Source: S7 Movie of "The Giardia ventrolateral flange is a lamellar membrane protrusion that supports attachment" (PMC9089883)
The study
The authors study the ventrolateral flange, a thin, flexible sheet of membrane around the ventro-lateral edge of Giardia lamblia trophozoites, and a protein located in it, Flangin. They deplete or alter flange proteins and examine flange shape, cell division and attachment.

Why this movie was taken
The cells carry a tetracycline-inducible N-terminal fragment of Flangin (amino acids 1-362, containing the Bro1 domain) fused to mNeonGreen. Fluorescence filming can itself disturb Giardia division through oxidative stress, so this line was also filmed by DIC (transmitted light) alone. There is one greyscale panel and no fluorescent signal is shown, so the fragment is not visible. The live imaging methods describe cells under soft agarose at 37 °C in low oxygen. The printed clock is read as min:s and runs from -02:24 to 08:06, about 6 s per frame; what time zero marks is not stated. There is no scale bar in the frames.

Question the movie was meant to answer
In a cell expressing this fragment and filmed without fluorescence, how do the flange and cell division proceed, and over what time?

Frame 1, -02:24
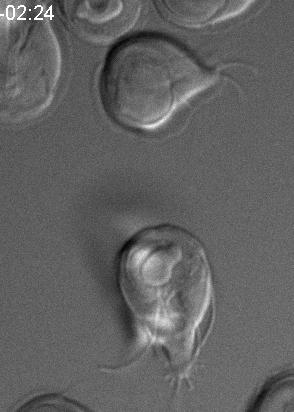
Giardia trophozoites are binucleate, teardrop-shaped parasites that grip a surface with a microtubule-built ventral disc and swim with four pairs of flagella. The ventrolateral flange is a thin membrane skirt around the cell's edge. The upper cell may be preparing to divide: its body is rounder than a teardrop, a large curved contour, probably the disc or its remnant, stands away from the margin inside it, and a narrow rim, probably flange, still borders much of it. Control cells of this study look similar in the minutes before cleavage.

From other work, Giardia divides without a myosin contractile ring, and flagella supply tension that starts daughter separation (PMC8011197). The flange must also be remodelled and supplied to two cells. A Bro1-containing Flangin fragment might interfere with that. Expression cannot be checked here.

The central cell is broad, with a notched rear, a long trailing flagellum and a tuft of flagellar tips. Its bilobed and rounded internal bodies also occur in non-dividing cells of the control films, so nothing marks it as dividing; it shows no furrow.

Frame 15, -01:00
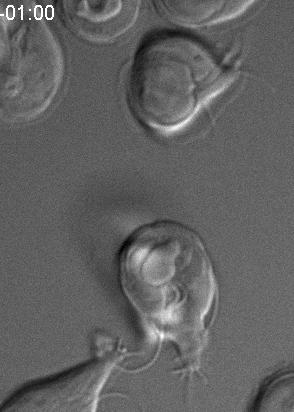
Neither cell divides during these 84 s, though both stay active. The central cell keeps its smooth anterior, its notched rear and its off-centre rounded body, with no furrow, while the flagella at its flanks and rear bend back and forth. The curved lines in its mid-body sharpen and fade from frame to frame, so they are probably moving flagella rather than a new cytoskeletal structure. Ventral flagella beat about nine times a second in other work (PMC3150270), so 6 s sampling catches only scattered postures.

The upper cell slides tail-first by about a third of its width while its inner, probably disc, contour stays whole, so it is probably not firmly clamped. Its narrow rim persists and changes contour, as a flexible sheet would, and shows no clear retraction.

Another trophozoite repeatedly swings its tail in beside the central cell, probably pivoting, and is not a daughter.

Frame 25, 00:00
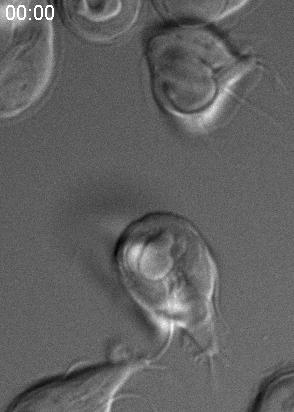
The upper cell is probably entering cytokinesis, although its margin is not yet cleaved. Its inner contour, whole and rounded at -01:00, withdraws from the body edge on one side by about -00:30, becomes scalloped at -00:18 and is crossed by a darker cleft by 00:00. A control cell of this study goes through the same change in the half minute or so before cleavage, so this is more likely the old disc letting go, or two daughter domes taking shape, than tilting alone. Its margin also bulges, which suggests a loosening grip. Its rim is harder to follow on the bulging side but still lines the tail flank, so the flange has not been clearly withdrawn.

The central cell barely changes for about 48 s, then shifts slightly forward and turns. Its anterior stays smooth and its rounded body moves with it, so this is repositioning, not furrowing. Its trailing flagellum straightens toward the trophozoite that has swung back in, whose flagella or a nudge may have contributed.

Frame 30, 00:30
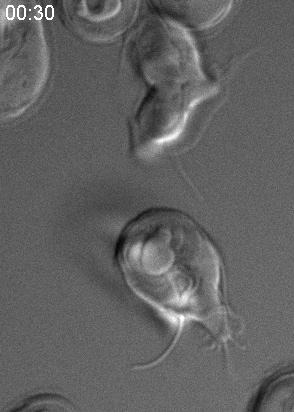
The upper cell is now dividing. Its margin dents opposite the flagellated tail by 00:12, and by 00:24–00:30 the dent is a deep notch between two lobes that extend in opposite directions but remain joined toward the tail. This furrow advances from anterior to posterior, as in control divisions of this study, and zero probably marks about the start of cytokinesis.

Two domed regions, probably forming around daughter discs, replace the single inner contour, and the last curved piece shrinks to a hook and is lost as the cell tips. A thin rim still follows the tail side of the lower lobe, and a fainter edge flanks the upper one. Flange membrane therefore seems to remain while the furrow deepens, although focus limits its width. Flagella sweep outward and may help pull the lobes apart.

The central cell beats its flagella but does not furrow.

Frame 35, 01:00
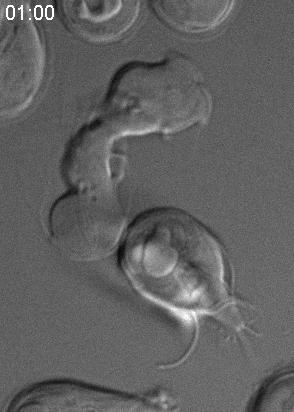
The dividing cell has opened into two daughter lobes facing away from each other, still joined through a broad cytoplasmic bridge at their rear ends. The change is abrupt: the cell is still compact and notched at 00:36. By 00:42 one rounded lobe lies flat beside the central cell while the other is out of focus, and by 00:48 both lobes lie in the focal plane. They then barely move until 01:00.

Both lobes have probably settled onto the surface, perhaps gripping it with newly built discs, although no disc spiral can be resolved. If so, they can now pull against each other.

The upper daughter has only a short, uneven fringe at its far edge, and the lower daughter shows no rim beyond its body, only a thin line that could be a flagellum. Much of the flange is therefore probably missing or folded at this point. Small structures shift where the lobes meet the bridge, possibly flagellar bases. A loop beside the bridge holds its shape for 12 s, so it is a slack flagellum or a membrane fold rather than a beating flagellum.

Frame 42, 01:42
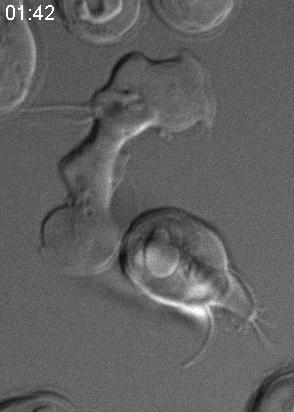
The daughters are pulling apart slowly, stretching the bridge between them rather than cutting it. The lobe beside the central cell creeps away from its sister by about a fifth of its width while the other stays nearly in place, and the bridge lengthens and straightens. By 01:30–01:42 its rounded outer side has become angular. This fits traction by daughters that have gripped the surface, although crawling or flagellar force could contribute.

Flagella swing out from the junction of the upper daughter and bridge. From 01:24 a pair lies almost straight toward the left neighbour, perhaps braced or caught against it. The loop beside the bridge flattens and lengthens with it, which favours a membrane fold taking up strain over a flagellum.

The upper daughter keeps its short, irregular fringe, probably flange, while its margin becomes more lobed. An arc beside the lower daughter comes and goes between frames, so it is a flagellum; no flange can be made out there. The central cell keeps beating its flagella without furrowing.

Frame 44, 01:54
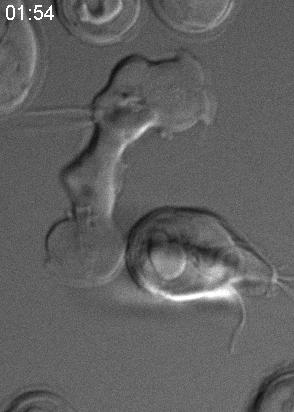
The lower daughter keeps creeping away from its sister, by roughly an eighth of its own width in 12 s, while the upper daughter stays put. The bridge lengthens slightly but does not clearly thin, so stretching still precedes severing. The fold along its side flattens almost completely against it, supporting slack membrane being drawn taut. The flagella reaching toward the left neighbour stay nearly straight, still consistent with being braced or caught.

The central cell changes most, but by turning: its tail swings around by about 20–30° and its front shifts away with the advancing daughter, whose edge stays against it. The daughter is probably nudging it, with its own flagella helping, which suggests the cell is not firmly attached. A round internal body travels with it and keeps its size, and no furrow appears.

At the upper daughter's outer edge, a thin flap becomes broader and clearer, probably flexible flange bending into focus rather than new membrane.

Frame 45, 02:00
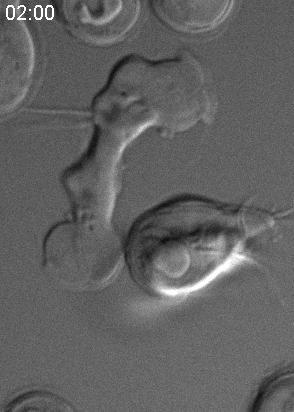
The central cell is pivoting under its own power. In 6 s its tail swings by roughly 25–30° while its front stays against the lower daughter, which advances only slightly. So small a push can hardly explain so large a swing, so I gave nudging too much weight; flagellar beating and probably tail bending are the likelier drivers, with the daughter acting as a pivot. The cell's waist is now more angled where the tail begins, and short parallel lines show in its rear half, perhaps axonemes tilted into focus. The round internal body keeps its size, and there is still no furrow.

The dividing pair barely changes. The lower daughter gains a little distance, the upper one stays put, and the bridge remains broad, so there is slow traction without severing. The flagella reaching the left neighbour remain nearly straight, still consistent with being braced or caught. The upper daughter's thin outer flap persists, supporting flange there rather than a passing fold.

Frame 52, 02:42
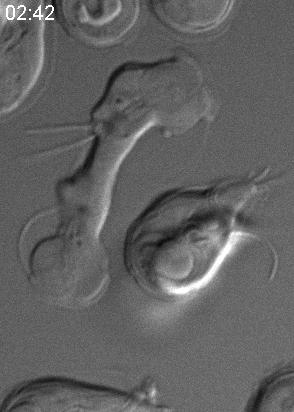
The lower daughter keeps crawling away from its sister, lengthening the bridge without clearly thinning it. It advances by roughly a quarter of its width in 42 s, and the bridge straightens while staying broad, so its cytoplasm still flows or stretches rather than being cut. The upper daughter holds its position, but its shoulder flattens, probably because tension reaches it through the bridge.

By 02:24 the lower daughter has parted from the central cell, yet keeps moving, so it does not need that contact for traction. A thin arc outside its outer edge appears by 02:24, fades at 02:36 and returns, so it is more likely a flagellum curling around the daughter than new flange. The upper daughter's flap persists, supporting stable flange there.

Its leftward flagella now change angle and splay between frames, so they are moving and are not pinned against the neighbour. The central cell largely stops turning after contact is lost, but its internal lines still flicker, consistent with beating axonemes, and it does not furrow.

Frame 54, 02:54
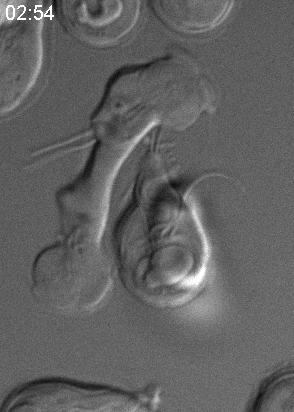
The central cell makes another quick turn, this time apart from the lower daughter. Its tail hardly moves in the first 6 s, then swings roughly 50° in the next 6 s until its flagellar tips reach the upper daughter where it meets the bridge. A gap lay between the cells when the swing began, so this turn needs no daughter as a pivot; the cell probably turns by flagellar beating and tail bending on a loose hold. A comb of fine strokes beside the tail fits flagella beating. The round internal body turns with the cell, and no furrow forms.

The lower daughter hardly advances before the swing, then steps outward by about a twelfth of its width during it, so the swing, or flow it drives, may have pushed the daughter. The bridge stays broad. The arc outside this daughter fades and disappears, supporting a moving flagellum rather than flange.

At the upper daughter's far end, a thin rim now stands apart from the thicker body edge, which draws back slightly inside it. This is probably flange flattening outward or being uncovered. Its leftward flagella swing together.

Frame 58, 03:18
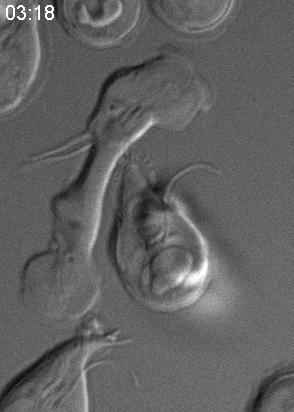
The lower daughter's outward creep slows sharply, and the bridge begins to slim. The daughter moves about a sixth of its width in 24 s, nearly all of it, mostly sideways, by 03:06. At that time a trophozoite ahead bends its tail sharply, bringing its flagella to the daughter's leading edge, and over the next 12 s the daughter gains almost nothing. The contact may hinder it, although weaker traction or tension in the bridge could do the same.

The upper daughter, until now the anchor, slips slightly after its sister; tension through the bridge could drag it, although its own flagella could also move it. Beside the upper daughter the bridge narrows by about a seventh, so cytoplasm may have started to leave that stretch. Its side fold remains as a blunt shoulder.

A thin arc stands off the lower daughter's outer edge at 03:06–03:12 and is gone by 03:18, again fitting a flagellum, not flange. The upper daughter's distal rim persists. The central cell's tail swings modestly along the bridge; it still shows no furrow.

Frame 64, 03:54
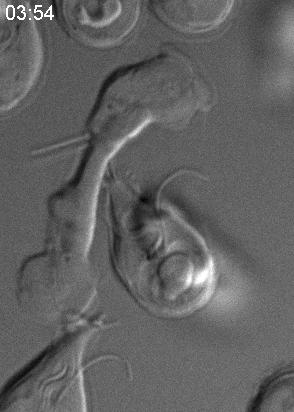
The daughters nearly stop separating, and the bridge still holds them together. In 36 s the lower daughter shifts slightly sideways while gaining almost no distance from its sister, and the upper one stays anchored. The bridge beside the upper daughter loses about another tenth of its width, perhaps because cytoplasm is slowly leaving it, but there is no localized constriction. The lower daughter stays against the tail of the trophozoite ahead, which may hinder progress, although weaker traction could do the same.

The upper daughter's thin distal rim stays outside the thicker body edge, separated by a narrow groove. It keeps its place from frame to frame, as flange would and a sweeping flagellum would not. Its leftward flagella converge into one nearly straight bundle with little change of angle here. The arc beside the lower daughter returns and fades again, as a flagellum would.

The central cell's flank alternates between smooth and indented, with a doubled edge, probably flexible flange rippled by flagellar beating. It still does not furrow.

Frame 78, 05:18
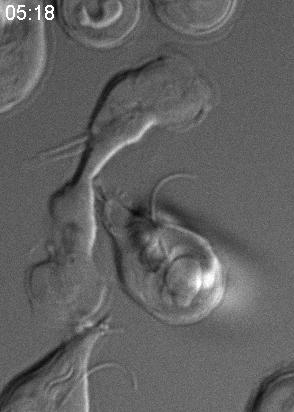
The bridge is now narrowing locally, a step beyond simple stretching. The stretch beside the upper daughter slims into a neck just above the old side shoulder. A kink appears in its smooth edge by about 04:06–04:18 and sharpens through 05:18. The neck loses over a third of its width, steadily until about 05:10, while nearer the lower daughter the bridge stays wide. Because the daughters hardly separate, stretching alone cannot explain this; cytoplasm is probably draining from the tensioned part. Giardia lacks myosin, so traction, membrane remodelling or both could drive it.

The upper daughter gains flange. A thin crescent appears outside its bridge-side margin and joins the rim at its far end, so flange probably regrows or unfolds while the cells are still joined.

The lower daughter mainly shifts sideways, as do the central cell and the tail ahead, so contact may be moving them together. The upper daughter's leftward flagella splay, swing toward the bridge by 04:48 and return. The central cell's flank ripples repeatedly, but no furrow appears.

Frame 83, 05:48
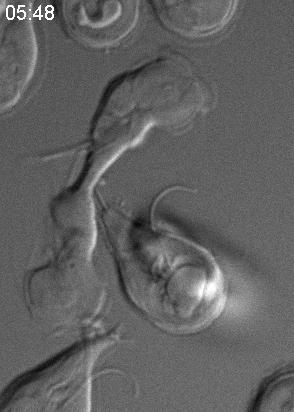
The bridge still joins the daughters, and its neck does not clearly narrow further in these 30 s. The kink shifts slightly toward the lower daughter while that daughter gains almost no distance, so the narrowing of the last interval was no quick run to abscission. Tension may be held, or membrane remodelling may limit the pace.

The flagella change most. By 05:30 a long one stands away from the upper daughter's outer edge, trailing back toward the bridge, and by 05:42 it is gone. Part of the sharp edge I called a flap was therefore probably a flagellum lying against the cell; the fainter rim farther out persists and remains the better flange candidate. From 05:42 a fine line also lies along the neck while only one strand points left, probably one of that pair swung down alongside the bridge.

The central cell backs slightly away from the neck, but its tail flagella still reach it. Its flank ripples again, without a furrow.

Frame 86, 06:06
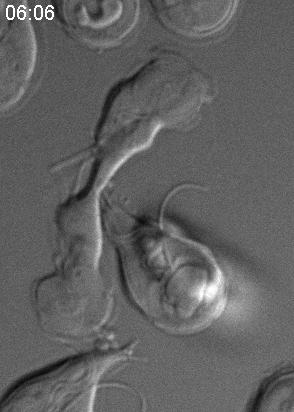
The bridge still holds the daughters together, and its neck resumes slow thinning, losing about a tenth of its width in these 18 s after the earlier pause. The lower daughter advances by roughly a tenth of its width while shifting sideways toward the central cell. The neck and the upper daughter's lower shoulder follow part of the way, while the upper daughter's far end stays put. The bridge therefore transmits much of this motion instead of simply lengthening, and the upper shoulder becomes more angular, probably under strain.

The tail ahead shifts the same way, and the small beads between it and the daughter travel along. This supports mechanical coupling, although which cell leads is unclear.

The upper daughter's rim, probably flange, now runs from its far end along both margins. Its leftward flagella angle downward and look shorter, probably tilting out of focus. The strand beside the neck fades and returns, as a flagellum would.

By 06:06 the central cell's tail margin folds inward beside crossing curved lines, probably flange or flagella moving. Its front holds still without a furrow.

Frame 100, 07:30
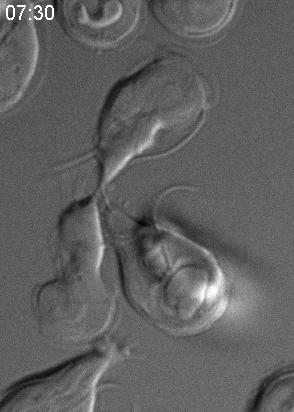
The bridge has now constricted to a thin thread, bringing the daughters close to abscission about seven and a half minutes after furrowing began. The neck slims steadily from 06:06, loses more than a third of its width by 06:48, and from about 07:00 is too fine to measure. The upper daughter's end tapers to a point, while the lower daughter's becomes a blunt shoulder. The lower daughter creeps only until about 06:30, then the two hardly move apart, so new stretching cannot explain this final thinning. Cytoplasm is probably draining into the two cells, aided by stored tension or local membrane remodelling. A fine connection still shows at 07:30, so severing is not established.

Both daughters now carry probable flange. The upper daughter's thin rim persists around its far end and both margins. The lower daughter, bare earlier, shows faint parallel rims along its leading edge and sides, and a clear internal arc, perhaps its new disc. A longer curved edge beside the upper daughter appears and vanishes between 06:30 and 07:30, so that one is a flagellum.

The central cell's flagella still reach the neck, so some pull there cannot be excluded. It does not furrow.

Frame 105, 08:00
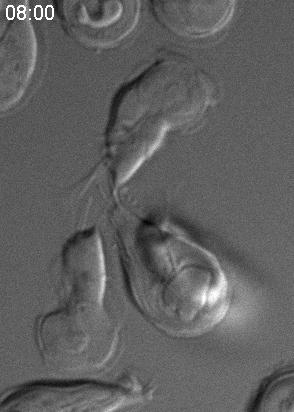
The daughters have probably completed abscission, about eight minutes after furrowing began. The lower daughter creeps slowly until 07:48, then speeds up, moving roughly two fifths of its width overall. A fine link still seems possible at 07:54, but by 08:00 its blunt rear stands clear of the upper daughter's pointed tip, with only thin strands, probably flagella, in the gap. A membrane tether too fine to resolve cannot be excluded.

The upper daughter shifts sideways too, so both cells probably contribute to the final pull. The tail ahead folds out of the lower daughter's path by 07:54, as it accelerates; relief of that obstruction may have helped, alongside loss of the bridge's resistance.

The long curved edge beside the upper daughter vanishes by 07:36, returns at 07:54 and disappears again, as a flagellum would, while the thinner rim closer to the cell, probably flange, stays. The lower daughter keeps thin rims along its sides, probably flange, and a faint internal arc, perhaps its new disc. The central cell still does not furrow.

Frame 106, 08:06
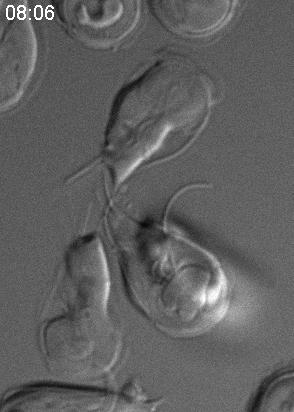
The daughters remain separate and keep moving apart, which supports abscission at about 08:00. In 6 s the lower daughter advances by roughly a tenth of its width, its blunt rear moving farther from its sister's nearly stationary tip. The strands between them shift and cross without visibly holding it back, so they are probably flagella, although a very fine tether cannot be excluded.

The long curved edge beside the upper daughter reappears within one frame, again fitting a sweeping flagellum. The lower daughter keeps its side rims and faint internal arc, and a thin line now spans its waist, either flange or a flagellum. Its shape is still far from a teardrop, so remodelling outlasts separation.

The central cell flicks out a curved flagellum and never furrows. The dividing cell thus completed cytokinesis in about eight minutes without fluorescence illumination, with probable flange on both daughters. Control cells filmed in this study separated in under a minute, but bridges can also persist for many minutes without this fragment, so one slow division cannot be blamed on it.

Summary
Giardia divides without a myosin ring, and its flexible flange must end up on two cells. Before zero, the upper trophozoite is rounded, with a large inner contour, probably its disc, and a narrow rim, probably flange. The contour breaks up from about -00:30, a furrow opens opposite the tail by 00:12 and is deep by 00:30, and a rim still borders the tail side. By 00:48 two lobes lie flat, facing apart but joined by a broad bridge; the upper has a short fringe, the lower no clear rim. The lower daughter creeps away until about 03:06, consistent with traction, then nearly stalls against a neighbour. The bridge narrows beside the upper daughter from about 02:54 to 05:10, pauses, and thins again from 05:50 to a thread by about 07:00. Meanwhile a thin rim, probably flange, extends around the upper daughter (02:54–06:06) and later shows on the lower (by 06:48–07:30). The lower daughter accelerates after 07:48, and the bodies are apart by 08:00. The central cell turns and beats its flagella but never furrows.

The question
Largely answered for one cell. A cell of this line, filmed without fluorescence, went from first furrow (00:12) to probable abscission (07:54–08:06) in about eight minutes, though a very fine tether cannot be excluded. Flange was not clearly withdrawn before furrowing, and probable flange regrew or unfolded on both daughters while the bridge still joined them. Another cell with this fragment, filmed with fluorescence (S6 Movie), kept its flange and failed to divide, so division is possible in this line when that light is absent. Two control divisions (S2 and S4 Movies) separated in under a minute, far faster. Yet a bridge can persist beyond 11 min in a cell imaged for Flangin (S1 Movie), so slow abscission is not specific to the fragment. Expression is not visible, and one division cannot show what the fragment changes.

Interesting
1. The bridge narrows while the daughters hardly separate (03:18–05:10 and 06:30–07:00). Cytoplasmic drainage or local membrane remodelling may finish what traction starts. The timing is clear, the cause unknown. Track bridge volume with a cytoplasmic dye, and perturb membrane-remodelling proteins.

2. Flange seems to return before abscission, and earlier on the anchored upper daughter than on the moving lower one. A steadier grip may let flange spread sooner, or focus may hide it on the other cell. Confidence is moderate. Film isolated pairs with a flange marker, and score rim width against movement.

3. The lower daughter's advance stalls when a neighbour's tail reaches it (03:06) and speeds up as that tail leaves (07:54). The neighbour may delay abscission, which would inflate the eight minutes; loss of the bridge could equally explain the final acceleration. This is one coincidence at each end. Compare cytokinesis times of crowded and isolated dividing cells.

